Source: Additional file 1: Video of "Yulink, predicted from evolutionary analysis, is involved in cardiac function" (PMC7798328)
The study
Yulink is a gene conserved from zebrafish to human, encoding a protein with WD40 repeats. The authors lower its expression with antisense morpholinos (MO) injected into zebrafish embryos before the 4-cell stage, and with shRNA in cultured mouse and human cardiomyocytes, and ask what it does in heart cells.

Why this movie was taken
It accompanies the comparison of the heart in live zebrafish embryos. Two panels are side by side. Left, labelled 5mmMO: embryo given the negative-control morpholino with five mismatched bases, labelled gata4::GFP (green) and fli-1::RFP (red). Right, labelled MO: embryo given yulink morpholino, labelled gata4::GFP only. The paper does not explain the reporters; gata4 lines usually label heart tissue and fli-1 lines usually label endothelial cells. The colours overlie a transmitted-light view. The related heart measurements were made at 2 days post-fertilization with a dissecting microscope and digital camera; the stage of these embryos, frame interval, playback speed and scale are not given.

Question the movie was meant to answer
How do the heart and its surroundings look and move in an embryo given yulink morpholino, compared with one given the mismatch control?

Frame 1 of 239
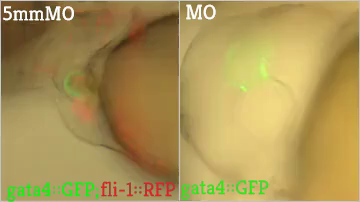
The embryonic zebrafish heart is a two-chambered pump hung in a fluid-filled pericardial sac between head and yolk. Venous blood normally enters the atrium from over the yolk, passes into the ventricle and leaves through the outflow tract; the myocardium contracts in sequence around an inner endocardium. The experiment asks whether this pump and its sac still form and work when yulink is knocked down. In other work MIOS belongs to GATOR2, which regulates mTORC1 (PMC10938194), but nothing here tests that.

In the mismatch control, the heart sits compactly against the yolk in a shallow sac. gata4::GFP outlines a curved wall, probably ventricular myocardium, with faint fli-1::RFP-coloured signal in its hollow that could be endocardium or blood. A second patch beside it is probably the atrium or inflow, and more signal follows the yolk margin, where endothelium lines the venous return.

In the yulink morphant, the sac is ballooned and clear, consistent with pericardial oedema, and the heart lies well away from the yolk. Its gata4::GFP is faint and diffuse apart from two bright spots. A thin strand runs from it toward the yolk, arching over a faintly outlined, rounded clear space, perhaps a stretched, thin-walled atrium or inflow. Magnification may differ between panels, and one frame cannot show beating or whether oedema is cause or consequence of poor pumping.

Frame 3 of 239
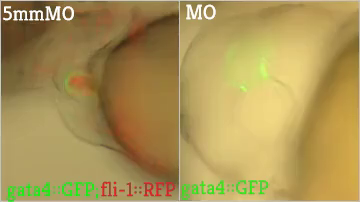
In the control, the atrium has probably just emptied into the ventricle: the fli-1::RFP-coloured patch beside the ventricle disappears as signal of similar strength fills the ventricular hollow. The gata4::GFP wall keeps its outer position but looks thinner around this fuller lumen, as expected of relaxed myocardium stretched during filling. The transfer falls within a single step, so its intermediate stages are not resolved.

A chamber's lining cannot leave its chamber, so the moving signal is more likely blood, from labelled cells or the blood's own colour, than endocardium, though a wall moving out of focus could contribute. Some of the signal along the yolk may likewise be returning blood.

In the yulink morphant, the faint gata4::GFP region, its two bright spots and the strand stay in place, with no visible contraction. This interval is too short to tell a slow or weak beat from a pause.

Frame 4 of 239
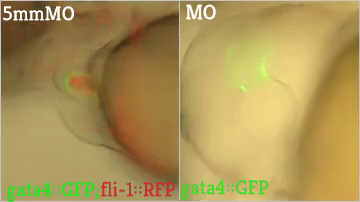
Neither heart reports anything new here: frame 4 holds the same image as frame 3. The control ventricle therefore still appears filled, with the fli-1::RFP-coloured signal in its lumen and none at the atrial position. In embryonic zebrafish an atrioventricular delay is present by 48 hours (PMC8371477) and separates filling from ejection, but this hold cannot be taken as that delay.

The yulink morphant heart is equally unchanged in its gata4::GFP regions and in the strand toward the yolk. This step says nothing about whether it beats; the test is whether it stays still while the control next empties and refills.

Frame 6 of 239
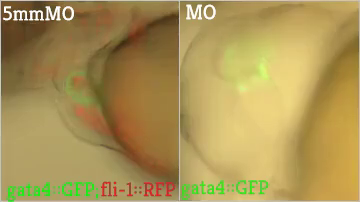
The control heart has moved from ventricular filling to ejection. Its gata4::GFP wall thickens and the fli-1::RFP-coloured signal shrinks to a small central remnant, as expected when ventricular myocardium shortens and squeezes blood toward the outflow tract. Signal reappears in the atrial position between ventricle and yolk margin, so the relaxed atrium is probably refilling from the venous return. This reciprocal change supports the blood reading and an alternating two-chamber beat. It falls within one image step, so contraction speed cannot be read, and the remnant shows that ejection may be unfinished.

The yulink morphant heart moves too, so it is not arrested. The strand toward the yolk fades and the outline of the clear space beneath it is lost, while a dark rounded edge emerges beside the gata4::GFP region and its lower spot spreads toward the other. The strand is therefore probably the wall of a thin atrium that has just shortened, perhaps pushing its contents into the gata4::GFP-labelled chamber and distending it. The gata4::GFP region has not shifted bodily. Passive tugging or a focus shift remains possible, and no blood transfer is visible, though this embryo lacks the fli-1::RFP reporter.

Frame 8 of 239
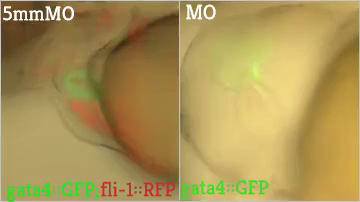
The control ventricle continues ejecting, probably nearing end-systole. Its gata4::GFP wall thickens inward until the fli-1::RFP-coloured remnant is a thin streak, as expected when shortening myocardium nearly closes the lumen. The atrium meanwhile holds a broader, stronger signal up to the ventricular base, so venous blood is probably still accumulating there while the atrioventricular junction is closed.

The yulink morphant's gata4::GFP region now makes its own movement, about three frames after the strand first faded. It shifts away from the yolk, broadens and fades, and its lower bright spot shrinks to a thin edge, while fine folds run below it in the presumed atrial wall. Atrium then ventricle would be the normal order, so this beat may still be conducted in sequence, with the ventricle swinging as it contracts. Rotation or a focus shift could add to the fading. The ballooned sac keeps its outline, and blood transfer remains unseen.

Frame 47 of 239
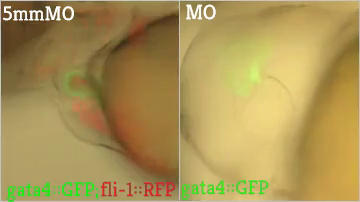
Both hearts beat rhythmically, but the yulink morphant completes far fewer beats. In the control, blood-like signal fills the atrium, passes to the ventricle as the atrium clears, then shrinks to a remnant inside the thickened gata4::GFP wall while the atrium refills. It does this about five times since frame 8, every seven to eight frames, confirming coordinated atrial and ventricular pumping.

The morphant beats only twice in the same stretch. Its strand fades and folds again near frames 24 and 43, about 19 frames apart, and between beats the heart lies almost still for longer than a whole control beat. Both panels advance at the same video frames, so held images do not explain this; a difference in original recording speed still could. If the speeds match, the morphant beats at less than half the control's rate.

The order within the morphant beat also changes. At frame 24 the presumed atrial wall shortens about three frames before the gata4::GFP region shifts away, as in the first beat, but by frame 43 folds and shift fall in the same image. Contractility persists, yet useful output remains unproven because no blood transfer is visible. The sac stays ballooned.

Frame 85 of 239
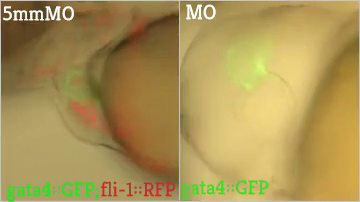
Both hearts keep pumping in their earlier patterns, with no visible decline or recovery. In the control, blood-like signal leaves the atrium as the ventricle fills, then falls to a faint ventricular remnant while the atrium refills. The gata4::GFP wall thickens and blurs toward the atrial side as the ventricle empties, probably because the contracting wall also shifts or twists.

The yulink morphant again beats only twice while the control beats about five times, and its two chambers now move almost together. Near frame 60 the presumed atrial wall shortens about two frames before the gata4::GFP region dims and shifts away; near frame 79 the strand folds in the same image as that shift. Both then relax, the strand smoothing out as the region regains its two bright spots. A ventricle contracting at the same moment as its atrium would have little time to be filled by it, so coordination across the atrioventricular junction may be failing. Passive tugging could also make one chamber follow the other.

Between these beats the heart rests for about ten frames, longer than a control beat. The sac stays ballooned with the heart stretched away from the yolk.

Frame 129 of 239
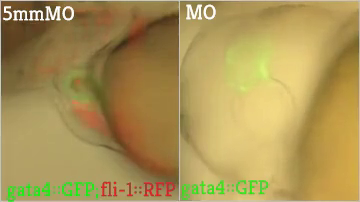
The control heart keeps its two-chamber beat, and one cycle shows the handover partly completed. The atrium is first full beside a nearly empty ventricle. Blood-like signal then fills the gata4::GFP-walled lumen while a smaller, dimmer amount remains in the atrium, as expected midway through atrial emptying. The atrium then pales to a streak along the yolk, and finally the ventricle squeezes its signal to a dot as the atrium refills. This strengthens the blood reading.

The yulink morphant beats twice in this stretch, and its chambers have changed order. Near frame 96 the gata4::GFP region dims and shifts away from the yolk about two frames before the strand shortens, and near frame 112 it leads by about three. A ventricle that moves before its atrium is not being driven by that atrial beat. With the earlier lag shrinking to nothing, this suggests that the two chambers run at slightly different rates.

From about frame 119 to 129 the morphant lies nearly still, its gata4::GFP outline and smooth strand unchanged while the control completes more than one cycle. This is the pause between beats. The pericardial swelling is unchanged.

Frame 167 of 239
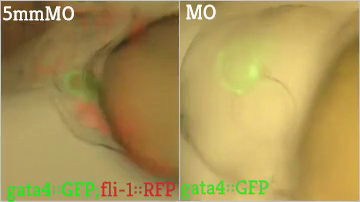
Both hearts are still cycling, with no decline or recovery. In the control, blood-like signal fills the gata4::GFP-walled ventricle as the atrium pales, dwindles there as the atrium partly refills, then vanishes while the atrium is full. The ventricle keeps a visible hollow, perhaps holding clear plasma, dim or out-of-focus blood. A labelled endocardial lining should still show there, so its absence further supports the blood reading.

In the yulink morphant the presumed atrial wall shortens twice in this stretch, near frames 134 and 153, whereas the gata4::GFP region makes three excursions, near frames 131, 148 and 164. Its lead over the strand grows from about three frames to five. The third excursion occurs while the strand stays smooth and drawn out: the region dims and spreads, then becomes a narrower ring shifted away from the yolk. The ventricle therefore seems to beat without a matching atrial contraction, which is hard to explain as one chamber tugging the other. Each chamber keeps its own spacing, about 19 frames for the strand and 16–17 for the gata4::GFP region. Swinging in the swollen sac probably adds to the shift, and effective ejection remains unproven.

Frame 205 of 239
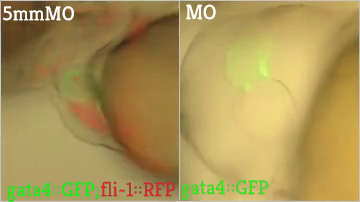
Both hearts still beat in their established states, so neither recovery nor failure is visible. The control again passes its blood-like signal from atrium to ventricle. The atrium then partly refills while the gata4::GFP wall closes around a shrinking remnant, and ends full beside a nearly empty ventricle.

In the yulink morphant the two chambers are out of step. Near frame 172 the presumed atrial wall shortens while the gata4::GFP region is bright and in place; the region makes its excursion only near frame 181, about half a beat later, with the strand drawn out. The next pair comes near frames 193 and 198, with the atrium again ahead. Each movement recurs fairly regularly, so the morphant beat is slow and its chambers poorly tied, rather than erratic. The control beats about five times in this stretch and each morphant chamber twice, if the recording speeds match.

Below the gata4::GFP region, the strand and a faint rounded edge enclose a clear space, probably a distended, thin-walled atrium, whose outline fades when the strand shortens. No blood colour shows there, which could mean little blood is passing through, but if the control's signal depends on fli-1::RFP, its absence here is uninformative.

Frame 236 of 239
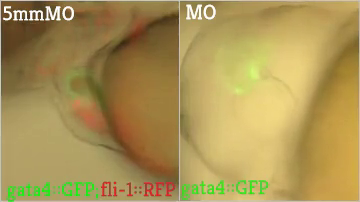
The control heart completes further beats, passing its blood-like signal from full atrium to ventricle while only specks remain behind, then refilling the atrium. The signal vanishes from the ventricle while its hollow is still wide, and the hollow then narrows as the atrial signal strengthens, so dim or out-of-focus blood may still be leaving. Over the whole movie the two control chambers stay locked, with about 31 ventricular fillings for 31 atrial emptyings.

The yulink morphant's chambers do not stay locked. The strand shortens near frames 210 and 229 while the gata4::GFP region is bright and in place; the region then dims and shifts away near frames 217 and 233, with the strand extended. The lag narrows from about seven frames to four, close to the three of the first beat. The gata4::GFP region has gained one whole beat on the strand: 14 excursions, about 17.3 frames apart, against 13 shortenings, about 18.7 apart. This pattern is what atrioventricular dissociation would produce, with atrium and ventricle following separate rhythms, although no electrical signal is recorded here.

By the end, the swollen sac and stretched heart persist alongside a slow beat. Both regions still contract, while effective output and the cause of the oedema remain untested.

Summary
The embryonic zebrafish heart moves blood through an atrium and a ventricle that contract in turn. In the mismatch control this works throughout. Blood-like signal leaves the atrium and fills the gata4::GFP-walled ventricle by frame 3; the wall then thickens and the lumen signal shrinks as the atrium refills (frames 6–8). About 31 fillings follow one another, one every 7.6 frames, each paired with an atrial emptying. With only about three distinct images per beat, the true rate could be higher. Frame interval and playback speed are unknown, so no heart rate in beats per minute follows.

The yulink morphant heart sits in a ballooned, clear pericardial sac, consistent with oedema, and is drawn out from the yolk by a thin strand, probably the wall of a stretched atrium or inflow. It beats slowly, with near-still pauses longer than a control beat. The strand shortens 13 times, about every 18.7 frames. The gata4::GFP region, probably ventricle, dims and shifts away from the yolk 14 times, about every 17.3 frames. It first follows the strand by three frames (5 and 8), coincides with it near frame 79, leads by three (112 and 115) and then five (148 and 153), and follows by four at the end (229 and 233). The sac neither visibly swells further nor recovers.

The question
The movie answers much of the question for these two embryos. Appearance is clear: the control heart is compact beside the yolk in a shallow sac, whereas the morphant heart is stretched and displaced in a swollen sac (frames 1, 47, 167, 236). Motion also differs. Control chambers alternate in a fixed relation. The morphant chambers keep moving, but slip past each other by a whole beat, and each completes fewer than half as many beats as the control. Both panels advance at the same video frames, so held images do not cause the slower beat, though different original recording speeds could. The slip between morphant chambers lies within one panel and does not depend on recording speed. Output cannot be compared, because only the control carries fli-1::RFP. One embryo per condition, with no rescue shown, cannot establish that yulink loss causes the difference.

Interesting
First, the morphant's two rhythms suggest atrioventricular dissociation. In normal zebrafish, slow conduction across the atrioventricular canal already delays the ventricle at 48 hours (PMC8371477), and damage to this junction, or stretch of the heart by oedema, could uncouple the chambers. Later work from the same field reports that YULINK regulates Serca2 (PMC9969694), so altered calcium handling is another possible cause. I am fairly confident of the two rhythms and less so of the mechanism; chamber identities are inferred and swinging adds motion. Calcium imaging with contraction uncoupled would test conduction; yulink mRNA rescue or a mutant would test specificity.

Second, the fli-1::RFP-coloured signal moves between control chambers, as blood would and a fixed endocardium would not. It could be labelled blood cells or haemoglobin colour. I am fairly confident it is mostly blood. Separate fluorescence channels and an erythroid reporter such as gata1:dsRed would test this.

Third, the morphant's presumed atrium is distended and shows no blood colour, which could reflect poor venous return, few red cells or simply the missing reporter. Other yulink morphants had defective veins, and severe ones seemed to lose blood flow (PMC9969694). Confidence is low to moderate. Chamber-specific myosin staining, with erythrocyte tracking in matched reporter embryos, would separate these.

